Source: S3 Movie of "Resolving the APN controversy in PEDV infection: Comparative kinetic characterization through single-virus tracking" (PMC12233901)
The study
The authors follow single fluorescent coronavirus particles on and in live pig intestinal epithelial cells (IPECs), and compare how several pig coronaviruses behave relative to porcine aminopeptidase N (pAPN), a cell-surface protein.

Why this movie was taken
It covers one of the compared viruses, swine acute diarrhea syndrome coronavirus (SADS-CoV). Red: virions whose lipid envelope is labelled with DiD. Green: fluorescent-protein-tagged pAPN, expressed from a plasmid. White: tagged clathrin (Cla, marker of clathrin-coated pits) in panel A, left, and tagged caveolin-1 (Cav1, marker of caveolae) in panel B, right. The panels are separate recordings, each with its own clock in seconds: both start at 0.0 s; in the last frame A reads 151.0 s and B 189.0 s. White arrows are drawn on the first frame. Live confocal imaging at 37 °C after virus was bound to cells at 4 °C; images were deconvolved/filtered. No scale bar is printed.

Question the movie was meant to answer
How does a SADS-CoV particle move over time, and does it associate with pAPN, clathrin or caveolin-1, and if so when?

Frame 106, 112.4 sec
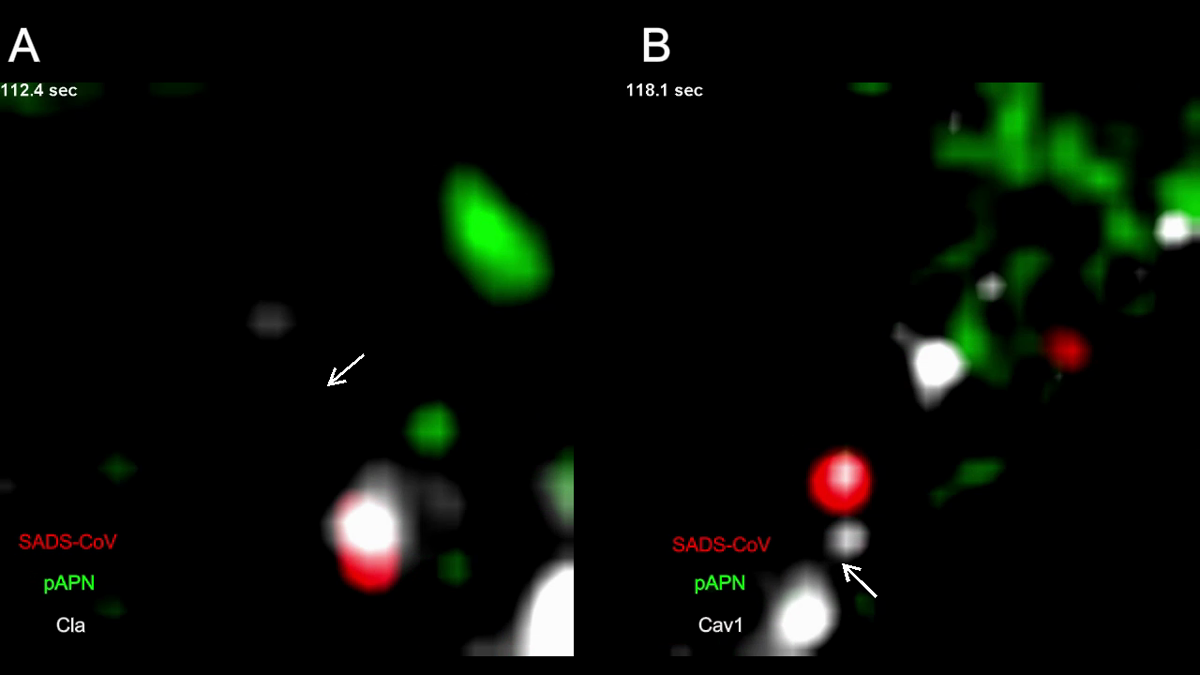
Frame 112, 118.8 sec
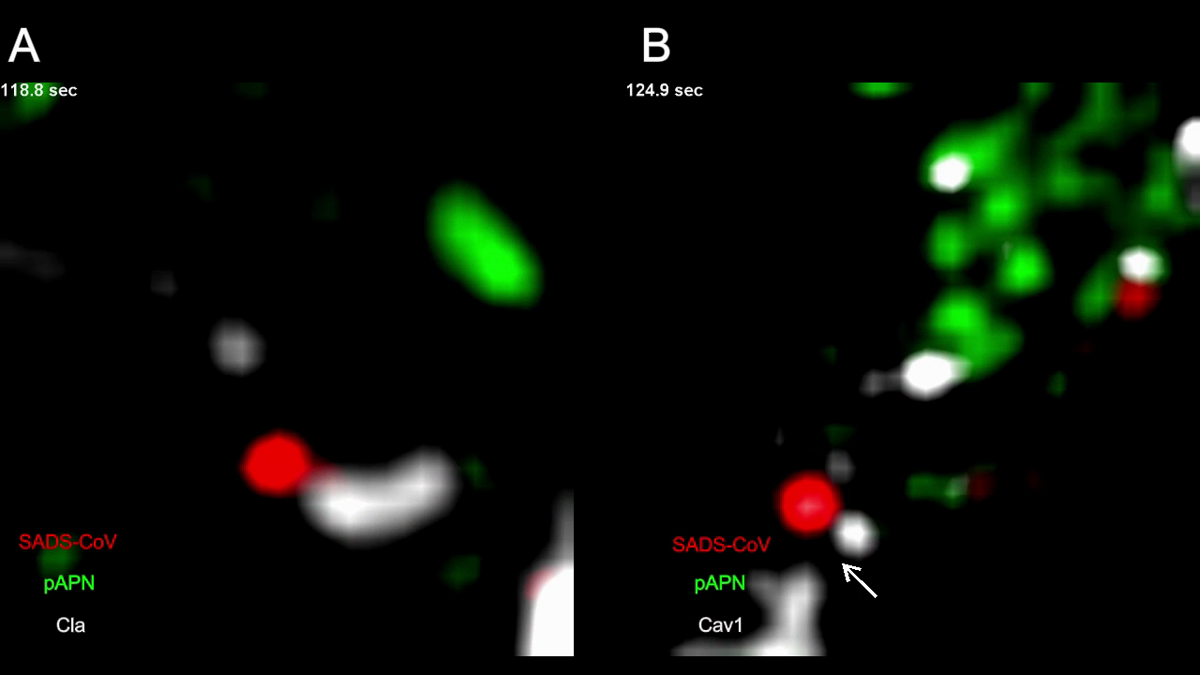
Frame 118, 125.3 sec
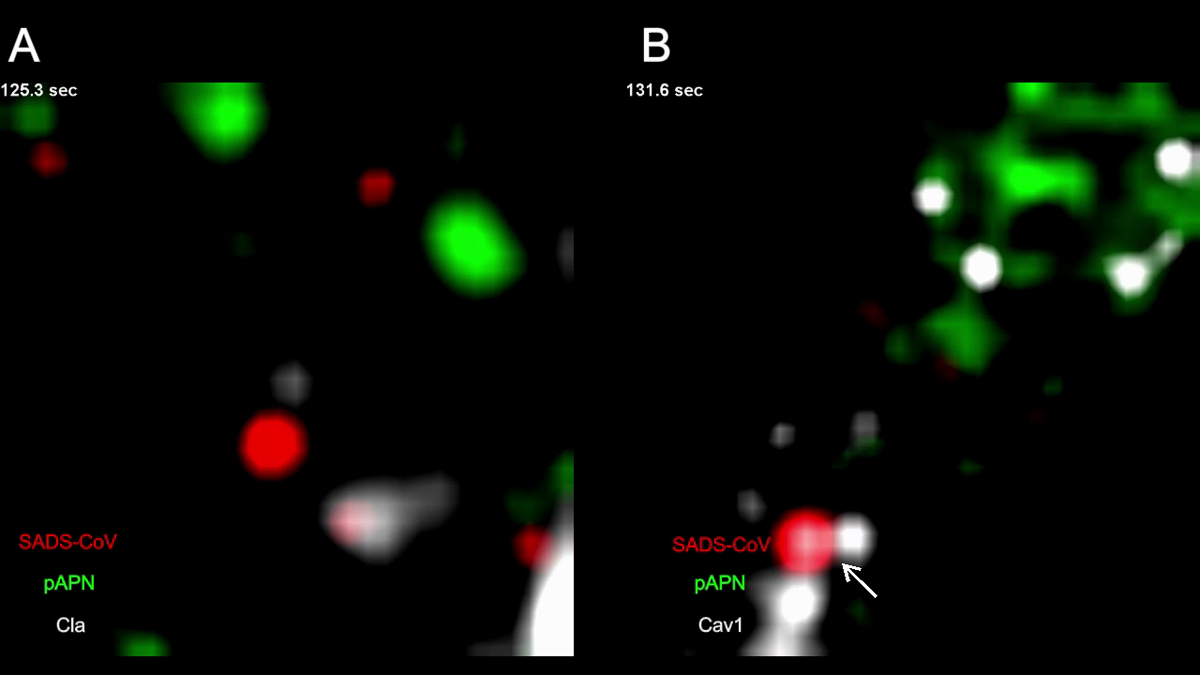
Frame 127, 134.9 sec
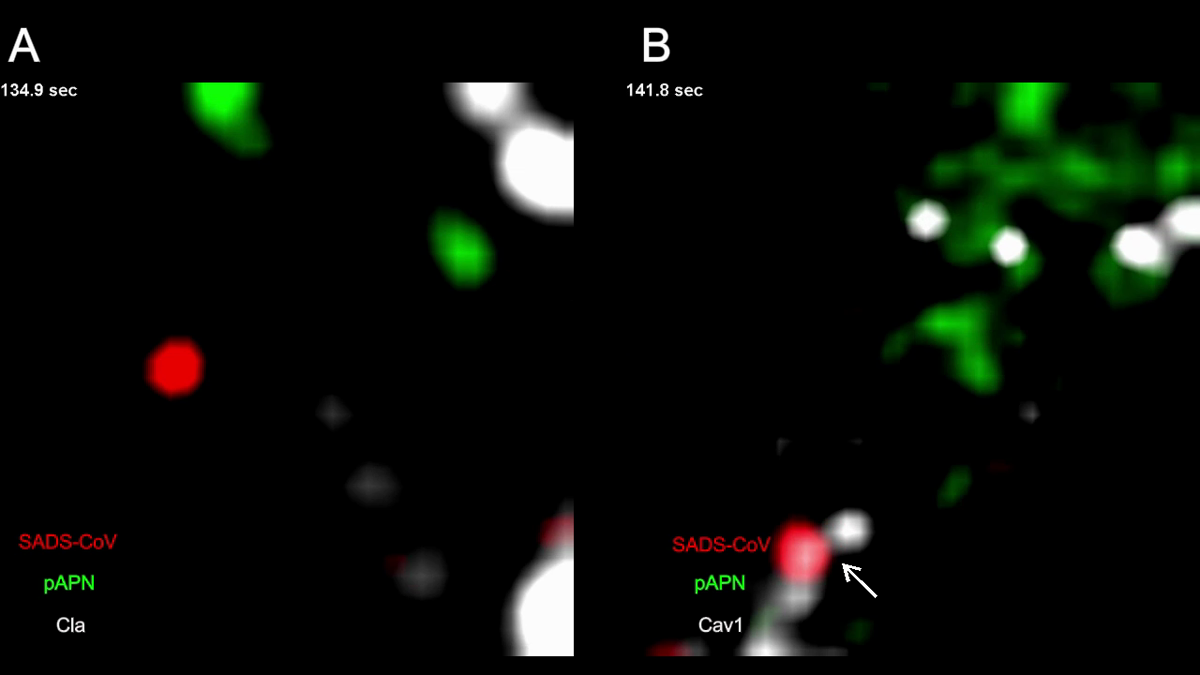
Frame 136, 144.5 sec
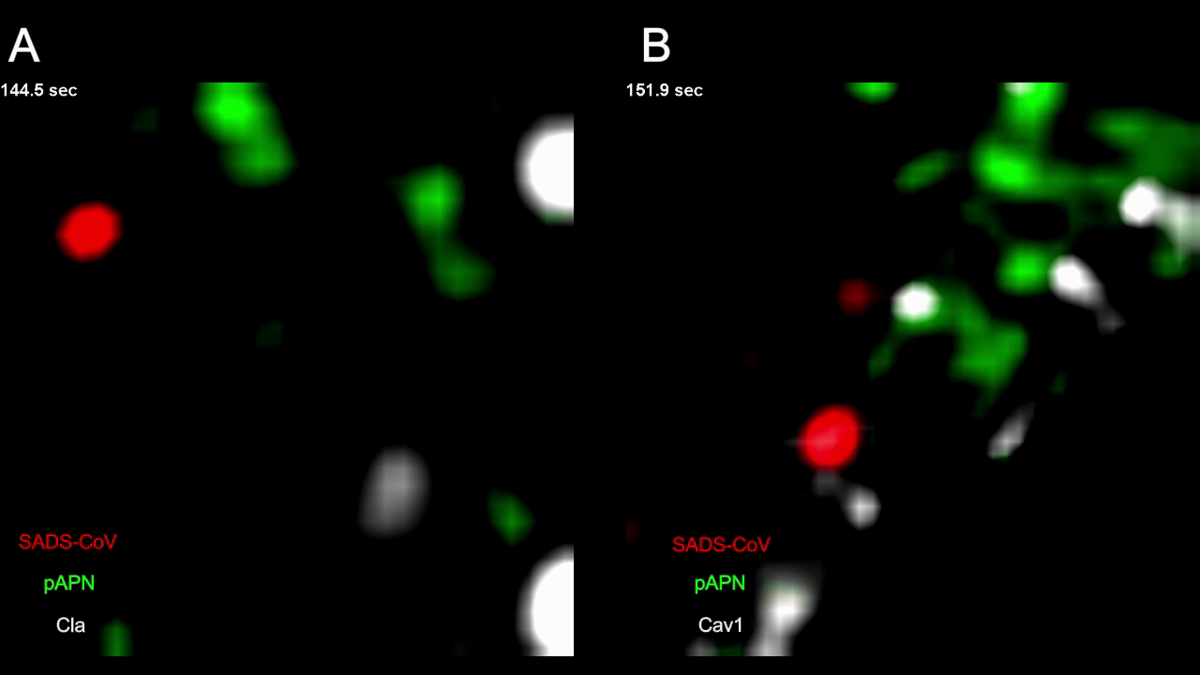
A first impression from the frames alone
Clathrin is drawn into a curved tail behind the virion as it leaves, then fades. Seen: at 112.4 s the virion and clathrin are compact. By 115.6 s the virion has made a step as long as those of its later run, and it sits at one tip of a clathrin structure elongated over two or more virion widths. The tail is curved at 118.8 s, separated at 122.1 s and nearly gone by 134.9 s. Established: a clathrin cage normally encloses its cargo and is dismantled on the vesicle after scission. Inference: a virion at the tip of an elongated coat suggests it was pulled out of a plaque or clathrin-bearing endosomal tubule, with uncoating after departure. Two clathrin objects that separate, or movement during sequential channel capture, could look similar.

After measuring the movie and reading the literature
Clathrin lengthens as one virus particle leaves
In one recorded event, the clathrin patch under a coronavirus particle became a long, curved shape for about two time points as the particle left, but the recording cannot show whether one clathrin structure was stretched or several neighbouring ones came into view.

What cannot be tested comes first. This file cannot tell one stretched clathrin structure from several neighbours: channels are shown as one filtered plane, the coat is clipped, and there are no markers for pits, plaques or endosomes. What follows is one event in one recording.

A virus particle stays about 110 s on a bright clathrin body, then leaves. Time points are repeated three times in the file, so the departure spans eight samples. Between 112.5 and 115.7 s the virion jumps 102 px, about 1.5 um, matching its later longest step. The clathrin lengthens at the same sample. Its bright core reaches 107 px at 115.7 s and 148 px at 118.9 s; in all 36 earlier samples it was 97 px or less. So the lengthening is real, and strongest in one sample.

The check also weakened my case. With a low threshold, including dim surroundings, bodies of similar length appear earlier, up to 163 px at 35.3 s. My first shape test missed the longest sample, because it cut off the second lobe.

"A tail drawn behind the virion" is not shown. The body stays put while the virion leaves, and grows in both directions. It is longest when the virion has hardly moved. Two lobes about 1.1 um apart are resolved in two of four elongated samples. A separate clathrin spot was near the coat in 7 of 36 earlier samples, including the last one before the jump. These favour neighbours parting. Against that, no earlier spot was nearly as bright as the second lobe, and two of the four samples show no second peak. I put neighbours at about 45%, a drawn-out structure at 25%, tilt or focus at 20%.

"Then fades" is partly right. Local clathrin falls 67% as contact breaks, against 15% elsewhere, and is nearly gone at 134.9 s, but signal rises again nearby by 141.4 s. A weak red spot lies on the remnant in three of four samples; whether it is a second virion or a membrane piece is unknown.

No clear repeat was found in 2 of 2 other clathrin recordings. The paper plots this event's velocity peak and clathrin loss in S5E-J but not the shape; Fig 5K-O has no clathrin. The nearest known work, PEDV tracking by the same group, has clathrin disappearing before the run. What remains new is a lengthened clathrin body outlasting contact, in one event, with its cause untested.

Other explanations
1. One continuous plaque or clathrin-bearing tubule drawn out by the virion, about 25%. For: onset coincides with the jump; the virion touches one tip at 115.7 s; faint red bridge at 118.9 s; bridged curved outline; no comparably bright second spot beforehand. Against: body is longest when the virion moved only 21 px; extends on both sides; does not follow. A virion at the tip of a lengthened coat also occurs at 6.4 s with no departure.

2. Tilt or focus change of a round or flat coat, about 20%. For: z-step 1 um; DiD and clathrin flicker, clathrin rises again; earlier transient low-threshold elongations. Against: the bright core of 148 px (about 2.2 um, blurred) is too long for a tilted ordinary pit; a large plaque is not excluded.

3. Motion during sequential capture, about 5%. Channel order was not found in the Methods passages read. Against: stationary centroid, at least 2 samples.

4. Filtering and display clipping alone, about 5%. They enlarge objects and can bridge them. Against: 36 of 36 earlier samples, same processing, bright core <=97 px.

Whether the virion was internalised or detached at the surface is not shown.

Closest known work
Nearest opened: PMC8092227 (passages; same group, PEDV). Same: slow clathrin-bound stage then accelerated run. Differs: there the virion runs shortly after clathrin disappears; no lengthened clathrin left behind in the passages read. About 20% of its events are abortive, but those virions stay put. What is left as new here: in 1 event, a lengthened clathrin body outlasts contact with the leaving virion.
PMC2592694 (opened, passages; dengue): clathrin rises, disappears in seconds, virion runs.
PMC2667253 (opened, passages; VSV): partly coated pits with an elongated clathrin-free neck; clathrin lost before the run; nanometre scale.
PMC2731173 (opened, passages): long-lived plaques that move inward and dissolve; motile clathrin is mostly endosomal; no virus.
PMC6266293 (opened, passages; baculovirus): clathrin signal falls to background on the virion. PMC6256031 (opened, passages; reovirus): nothing on elongation seen.
PMC5511353 (abstract only): plaques as hubs associated with coated pits.

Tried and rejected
- Frame count as evidence: rejected; each sample is shown 3 times.
- Shape test, added at this check: unsplit coat with the right-hand neighbour trimmed, four thresholds. It supports an unusual bright core (36 of 36 earlier samples shorter at B>100) and goes against unusual length at B>35.
- Base rate of neighbouring clathrin spots, added at this check: 7 of 36 earlier samples (threshold 25, 30 to about 120 px); supports neighbours being present sometimes, not usually.
- Two red objects before departure: the count of red peaks is 2 or more in 18 of 36 earlier samples, but red-minus-white makes a rim round a bright coat that can split into two peaks, so I do not use it as proof of two particles.
- Large-object comparison: 2 of 46 objects in this panel pass length >=130 and ratio >=1.8, both from this event, but objects touching the edge or neighbour were left out; PEDV 0 of 42; TGEV 24 of 185, 6 of them near red, so long clathrin beside red is not specific to departure.
- Channel delay as sole cause: disfavoured. Whole-panel dimming: rejected for the 118.9-122.1 s drop.
- Clathrin conservation while lengthening: not testable, clipped.
- Literature searches found no report of a virion drawing out a clathrin tail; openly licensed titles and abstracts only.

